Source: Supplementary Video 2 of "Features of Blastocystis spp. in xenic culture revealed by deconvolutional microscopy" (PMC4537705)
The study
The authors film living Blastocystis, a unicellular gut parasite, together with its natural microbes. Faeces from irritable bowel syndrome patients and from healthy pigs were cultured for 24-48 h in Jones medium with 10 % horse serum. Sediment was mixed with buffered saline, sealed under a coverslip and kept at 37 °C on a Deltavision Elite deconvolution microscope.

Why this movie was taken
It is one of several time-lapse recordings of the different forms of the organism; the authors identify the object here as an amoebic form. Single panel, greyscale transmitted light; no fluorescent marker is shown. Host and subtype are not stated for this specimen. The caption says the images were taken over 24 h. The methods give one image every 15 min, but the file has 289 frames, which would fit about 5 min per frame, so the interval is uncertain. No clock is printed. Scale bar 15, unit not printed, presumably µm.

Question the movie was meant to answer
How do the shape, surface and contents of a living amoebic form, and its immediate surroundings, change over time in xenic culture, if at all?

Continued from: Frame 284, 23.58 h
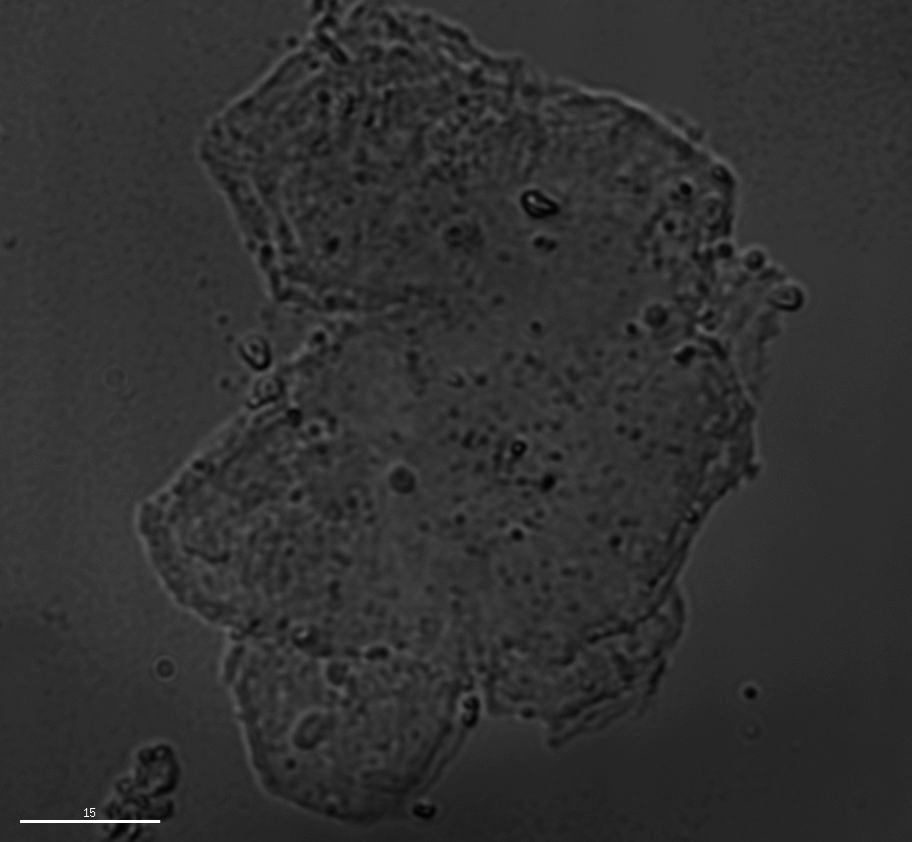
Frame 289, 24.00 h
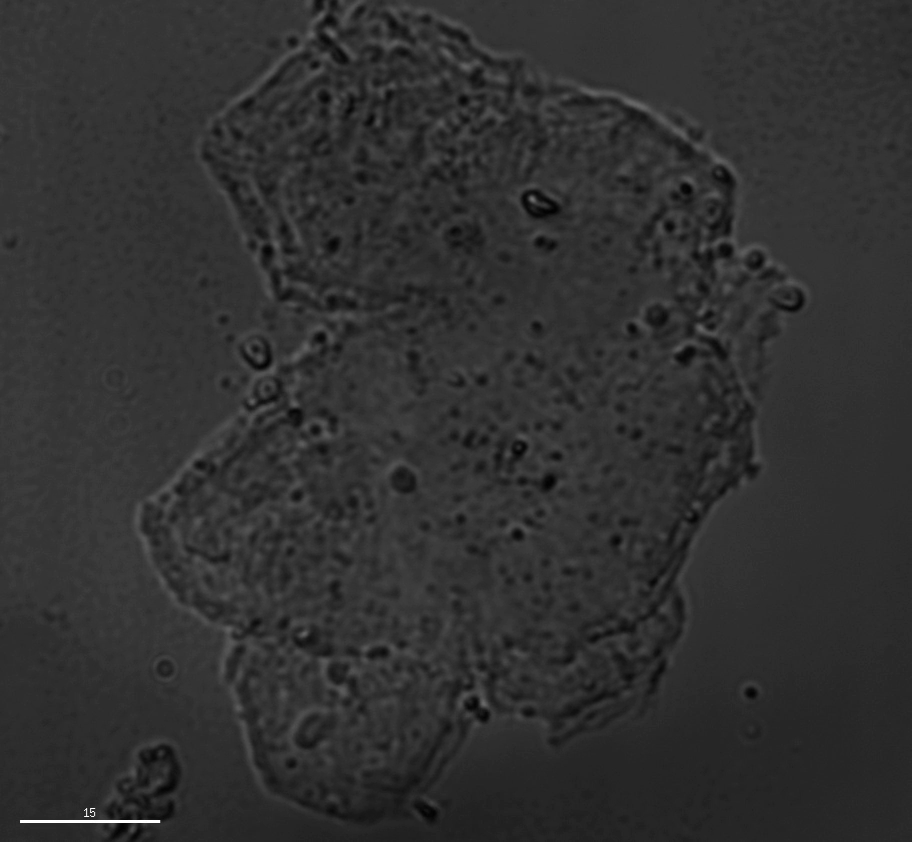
The body still neither crawls nor streams as the recording ends: its corners, granules, refractile inclusion and the nearby clump stay in register to within about 0.2 µm. What moves is a microbe-like object held in the cleft between the lower lobes. Its profile stays elongated along the cleft until 23.83 h, then by 23.92 h becomes two touching dark spots about 1.7 µm apart, set obliquely and still in place at 24.00 h. Because the earlier profile already had a waist, a joined pair of bacteria or yeasts pivoting is likelier than a division within five minutes, so my earlier reading of one lodged oval may have been too simple.

The rod at the lobe tip also turns while one end stays near the margin, as a loosely tethered bacterium would under Brownian motion. Neither object is engulfed. Mobile attachments beside an unchanging body again favour inert, probably squamous material, though viability remains untested.

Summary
The object behaves like a passive stack of thin plates carrying microbes rather than an active amoeboid cell. It neither crawled, streamed, visibly divided nor lysed between 0.00 and 24.00 h, assuming 5 min per frame. Most early interior changes involved distant structures together and fit a focal shift.

The body did slowly spread as a whole. Between about 1 and 8 h it grew by roughly 5 % both lengthwise and across, about 3 µm each way, and the notch opened; after 9.50 h little more was added. Particles fixed on the glass kept their spacing, so this was not a change in magnification. One even step of about 0.35 µm fell between 5.83 and 5.92 h. Plates flattening or sliding under the coverslip probably explain it.

Microbe-like objects were more dynamic. One was displaced and elongated in the cleft during that step and slid out by 9.58 h. A small one left the lower side lobe by 10.58 h and a sphere left the marginal bulge by 11.08 h. These last two apparently joined a dark particle in the fluid, then moved off as a pair that visited the lowest lobe several times until 18.00 h. A pair in the cleft pivoted by 23.92 h. None was engulfed. Shed squamous cells are my preferred identification; dormancy remains possible.

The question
The movie answers this partly. The body's outline spread outward in all directions (about 1 to 8 h), with little later change in shape. Its granules and refractile inclusion largely kept their pattern (6.50, 12.75 and 24.00 h), so the contents show no streaming or digestion. Its surface gained particles and lost some that had lain at or under its edges (6.17 to 11.08 h), and the surrounding fluid carried transient microbe-like objects (9.58 to 18.00 h). The movie does not confirm an amoebic form: no pseudopod, engulfment or identifiable *Blastocystis* organelle appears. Lack of movement is weak evidence, because amoeboid forms are not known to move visibly (PMC10732137); the size is stronger, since one study found amoebic forms of 2.9 to 8.0 µm (PMC3853151) against about 65 by 85 µm here. The movie cannot establish identity or viability, and rates depend on the uncertain frame interval.

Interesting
1. The whole body spread by about 5 % and then stopped, with one abrupt step near 5.9 h. Stacked squamous cells could be flattening as the mount thins; uptake of water or slow cell spreading are alternatives. Confidence in the movement is high, in its cause low. Measuring thickness with z-stacks, with fixed cells and a spaced coverslip as controls, would separate these, and keratin and DNA stains with a *Blastocystis* antibody would settle identity.

2. The roaming sphere and its small companion seem to have come from two different margins, met at 11.17 h and then travelled together. That favours adhesion over a budding yeast. Confidence is moderate, because each release spans one frame gap. Faster imaging with continuous tracking, plus chitin staining, would test it.

3. The cup in the notch (12.75 h) looks like a closed, ringed profile about 3 µm wide by 24.00 h, with another beside it. A shell may have curled or tilted, which weakens rupture, or a new cell may have settled there. Confidence is low. Frequent z-stacks and a membrane dye would distinguish them.

